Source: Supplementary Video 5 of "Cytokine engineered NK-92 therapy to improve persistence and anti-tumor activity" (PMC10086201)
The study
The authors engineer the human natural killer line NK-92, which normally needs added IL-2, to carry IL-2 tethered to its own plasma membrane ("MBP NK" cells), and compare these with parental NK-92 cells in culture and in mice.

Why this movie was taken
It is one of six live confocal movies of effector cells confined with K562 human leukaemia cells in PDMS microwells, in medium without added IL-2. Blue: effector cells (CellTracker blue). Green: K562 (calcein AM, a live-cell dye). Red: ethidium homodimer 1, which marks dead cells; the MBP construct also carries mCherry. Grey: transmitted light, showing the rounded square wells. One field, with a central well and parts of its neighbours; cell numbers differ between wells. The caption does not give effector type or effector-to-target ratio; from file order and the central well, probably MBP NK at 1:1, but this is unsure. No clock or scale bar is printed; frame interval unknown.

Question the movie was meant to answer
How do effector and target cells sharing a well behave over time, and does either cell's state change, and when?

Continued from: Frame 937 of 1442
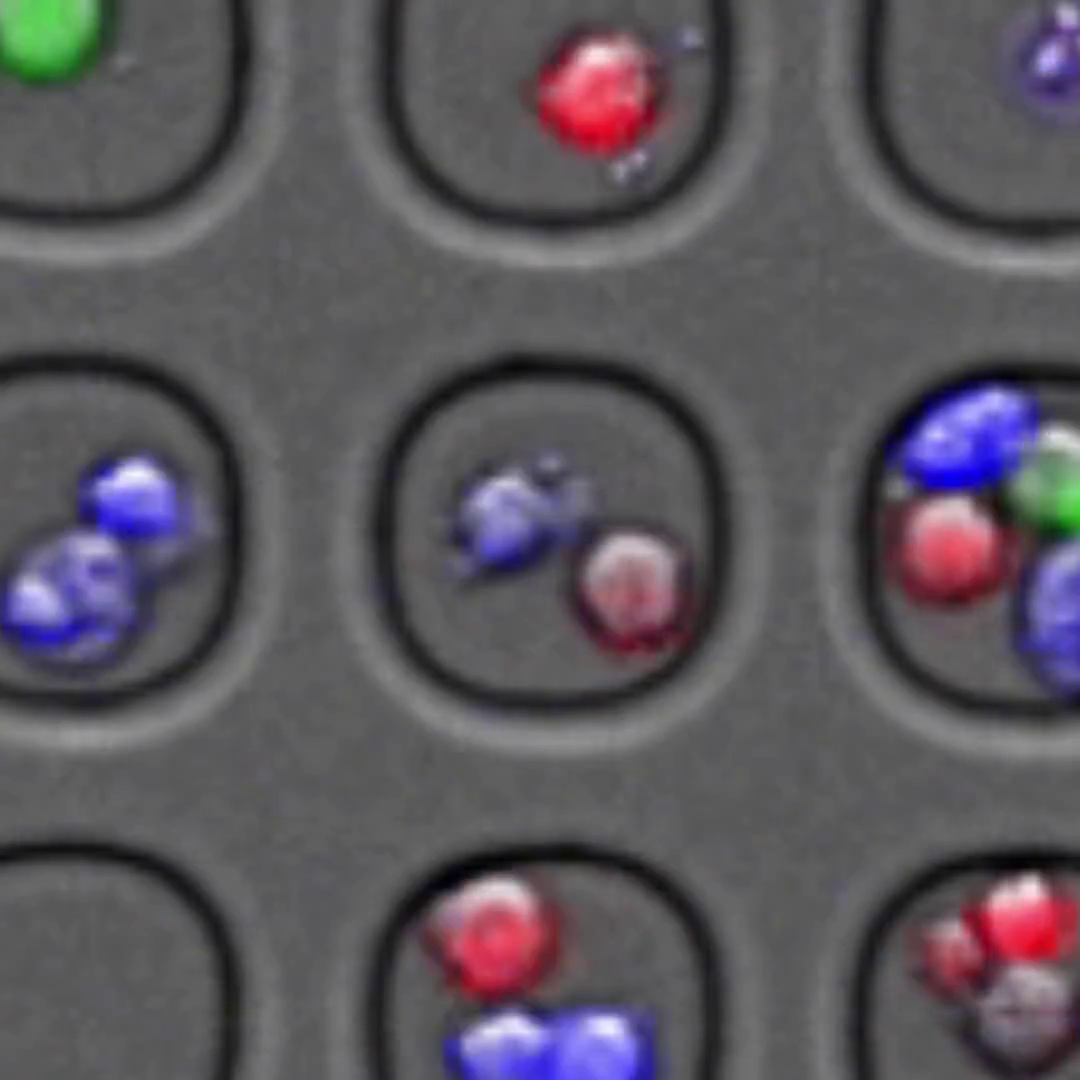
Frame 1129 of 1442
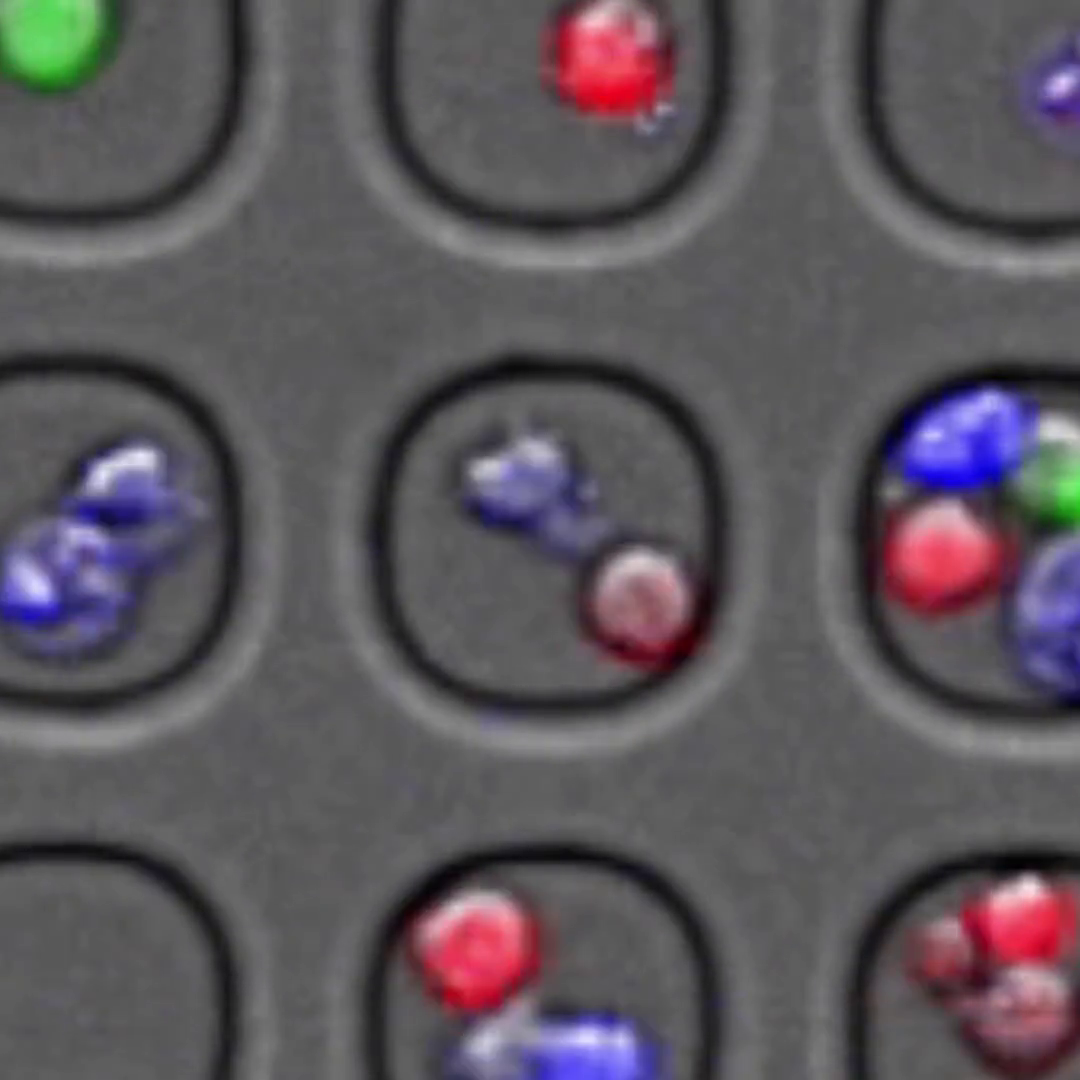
The central effector is still mechanically alive, which weakens my early-apoptosis reading. Its knobs and fine projections come and go as the body turns angular, rounds and turns angular again. Late in this interval it pulls away from the corpse yet leaves a pale arm stretched back toward it. Such polarised reshaping needs a working actomyosin cortex and, with ethidium still excluded, fits a thin, perhaps stressed cell better than a disintegrating one. Effectors in the side well and the well below also change shape. One below turns pale as it tapers toward its corpse and stays pale in successive images beside a bright partner, so it is probably losing CellTracker rather than only thinning; focus may contribute.

The last K562 to lyse in the lower corner well slowly gains ethidium homodimer, confirming membrane failure. The crowded-well corpse also stains more strongly, while the calcein-positive K562 beside it survives despite nearby effectors. Proximity alone is therefore not enough to kill. The K562 in the upper side well, with no effector in view, also keeps its calcein.

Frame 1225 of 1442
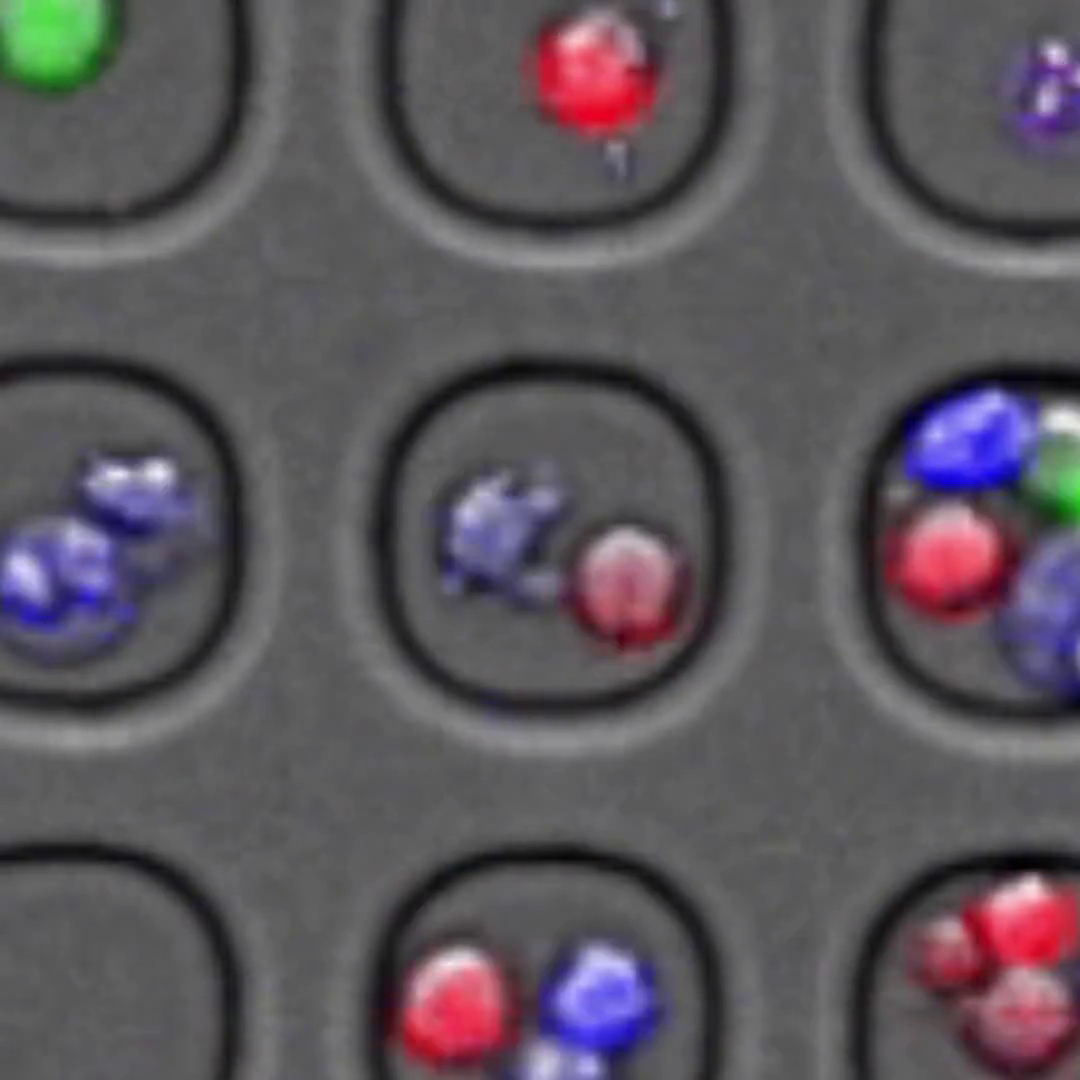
The surviving effectors are still crawling and reshaping, while no further K562 in view loses its calcein. The central effector becomes star-shaped, with spikes on several sides, while its arm still reaches toward the corpse; it then withdraws that arm, gathers into a compact angular body, and sends a new arm to the corpse from its lower flank. This repeated building and dismantling of protrusions, with ethidium still excluded, further weakens my early-apoptosis reading. The corpse, itself inert, shifts slightly toward the effector, perhaps pulled or nudged.

In the well below, the bright effector changes from elongated to compact and climbs beside the corpse, which moves down the wall and is probably displaced passively.

The small, granular CellTracker-positive effector at the edge of the upper well beside the crowded one gains still more red-channel signal. It had none until after it shrank abruptly, so this is ethidium entering a dead effector rather than mCherry. No healthy effector shows mCherry, so the effector type remains unresolved.

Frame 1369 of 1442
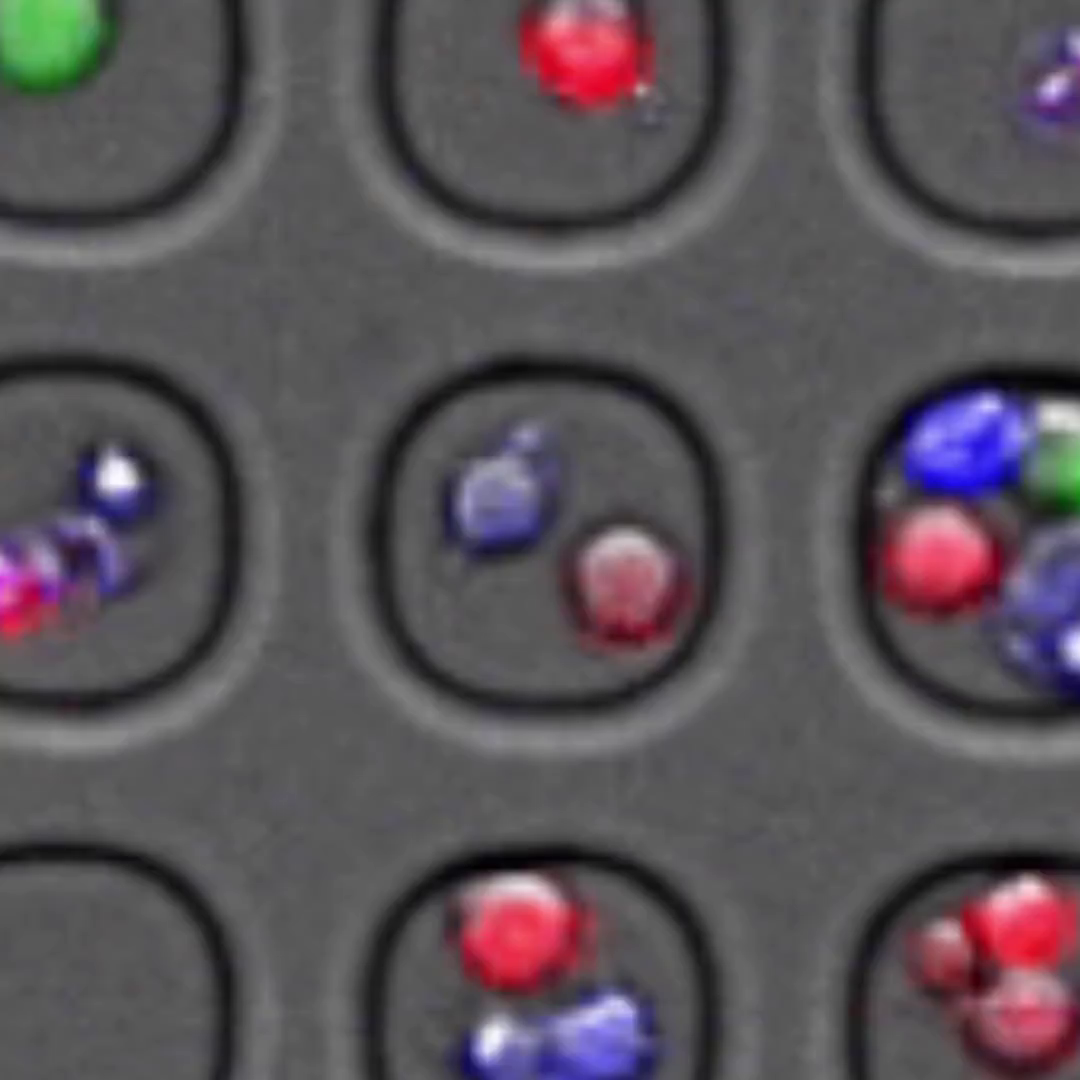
Two effectors in the side well break down while the central one keeps reshaping. The mottled effector suddenly loses the broad, pale cell body around its granules and collapses into a narrow, irregular remnant; ethidium-channel signal then appears in and under that remnant and grows stronger in each image. This repeats, in an effector, the leak-first order seen in the K562 cells, and the well held no visible K562, so the dead cell is most likely the effector itself. Its upper companion then shrinks within one image step into a small, smooth sphere, without ethidium so far. The cause is open: loss of survival signals, damage during co-culture or attack by the neighbouring effector would all look similar.

The central effector gathers into a compact body with a single arm toward its corpse, drops that arm, extends opposite projections, then rounds up with a small knob and a clear gap. This full release after repeated contact fits weak, reversible adhesion. It still excludes ethidium, so the knob could be a retracting protrusion or a bleb.

The two K562 cells still holding calcein, in the upper side and crowded wells, remain ethidium-negative, though the crowded-well one is dimmer. In the well below, the corpse slides up the wall, probably pushed by the two effectors rearranging beside it.

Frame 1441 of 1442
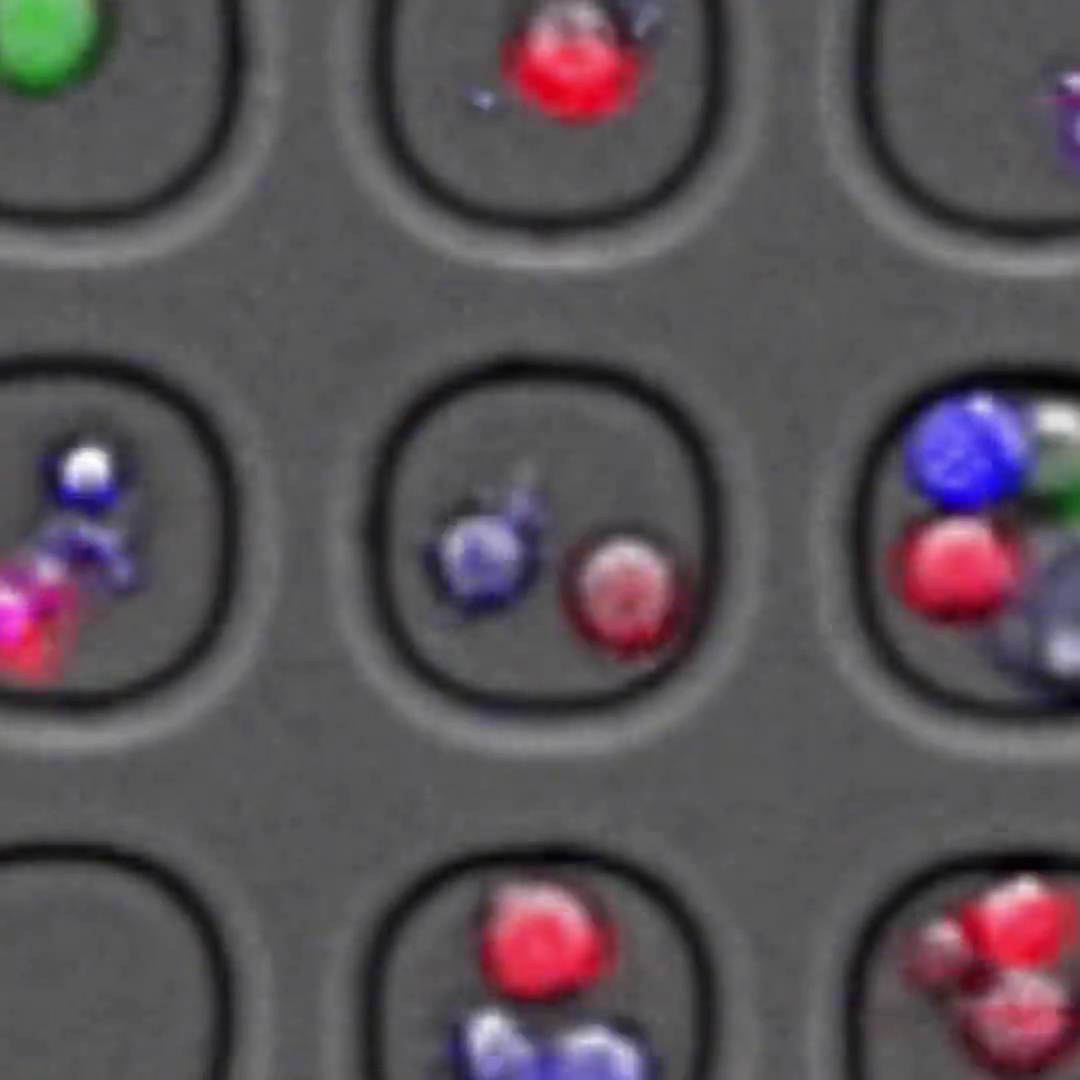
The surviving effectors end the movie still reshaping, but effector loss continues. The central effector stretches obliquely, with fine projections at both ends, then gathers into an angular body and rounds up, leaving a thin, knobby extension. It stays clear of its corpse and excludes ethidium, so its cortex still works, although most of its CellTracker has gone. In the well below, the paired effectors also change shape while the corpse shifts beside them.

In the crowded well, the lower, vacuolated effector loses about two thirds of its remaining CellTracker within a few images and leaves only a pale ghost, with no ethidium yet. By analogy with the other deaths its membrane has probably failed, while the other effector in that well stays bright. In the side well, the ethidium signal in the collapsed effector spreads and strengthens, its CellTracker overlap now broader, and the rounded companion stays small and smooth. This favours effector death there.

The crowded-well K562 turns distinctly dimmer as its neighbouring effector fails but shows no ethidium, so early leakage, a focus shift or movement out of view are all possible. The upper side-well K562, with no effector in view, stays calcein-bright, which suggests culture conditions alone need not kill targets. Effector type remains unproven.

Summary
NK-92 effectors crawl and probe K562 surfaces with actin-driven protrusions, and probably kill some through perforin and granzymes. K562 cells died one by one in a common order: swelling or blebbing in most whole cells, calcein loss within one image step, then slow ethidium homodimer entry. The shared early calcein fade was not death, nor simple bleaching: it bottomed out near frames 121–145 and then reversed in intact cells.

Only frame order gives the timing, and the 1442 frames hold just 61 successive images, each shown for 24 frames. The central effector approached its target by frame 25 and came closest again at 145; the K562 then swelled by about 40% in area and lysed between frames 361 and 385. In the lower corner well, small calcein-positive bodies failed between 169 and 193 and between 385 and 409, and their K562 neighbour between 889 and 913. The upper-well K562 lysed between 505 and 529, and those in the lower and crowded wells between 553 and 577. Two K562 cells still held calcein at the end, one dimly.

Effectors die too. One in the upper well beside the crowded one shrank between 481 and 505 and later took up ethidium. In the side well, one collapsed between 1273 and 1297 and turned ethidium-positive from 1321, and its companion collapsed by 1345. A crowded-well effector faded to a ghost between 1369 and 1441. The central effector excluded ethidium and kept reshaping, but became smaller and lost most of its CellTracker, mainly between frames 650 and 1000, while a bright crowded-well effector held its dye.

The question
Partly answered. Effectors contact targets briefly and repeatedly, and most K562 cells in view switch from calcein-positive to ethidium-positive, mostly at separate times (frames 361–385, 505–577 and 889–913). Effectors decline mostly later, between frame 481 and the end, and at least two take the same leak-first route.

Cause is less certain. No granule release is visible, no contact is evident in the images just before the central lysis, and wells are cropped. The upper-well K562 died with only CellTracker-positive pieces in view, although an out-of-focus effector-like body had drifted over that well near frame 121. The corner well did contain an effector early on. In another microwell study, spontaneous K562 death occurred in only a few percent of wells (PMC4820656), but conditions differ, and the surviving upper side-well K562 is only one informal control. The companion Videos 4 and 6 show the same calcein dip and partial recovery, lobes and lysis, whereas several K562 cells in Video 1 keep calcein to the end. Captions do not name the effectors, so this cannot yet be assigned to the tethered IL-2. Effector type and elapsed time remain unknown.

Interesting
1. Smooth calcein-filled lobes appear beside K562 cells in three wells (crowded by frame 217, upper by 433, corner by 625) and vanish in the same image step as the cell. They are probably large pre-lytic blebs caused by osmotic swelling, perhaps after pore damage; similar lobes precede lysis in Videos 4 and 6. Good confidence that they belong to the cell, low for the trigger. Test with a membrane dye, z-stacks and perforin-deficient effectors.

2. The central corpse gains ethidium slowly for the rest of the movie, yet stays several times weaker until about frame 1000 than the upper-well corpse, which died later. Corpses may differ in leak size or DNA exposure. The difference is clear, its cause unsure. Test with dyes of graded size, a nuclear marker and z-stacks.

3. The central K562 dies after about 16 images of brief or near contacts, without a visible broad synapse. Damage may accumulate over several sublethal hits, as reported for cytotoxic T cells attacking solid-tumour cells; that work describes killing of B lymphoma cells as all-or-none (PMC8410835). Low confidence, from one pair; one delayed lethal hit or spontaneous death would look similar. Test with calcium imaging in targets to detect pores, and a degranulation reporter in effectors.

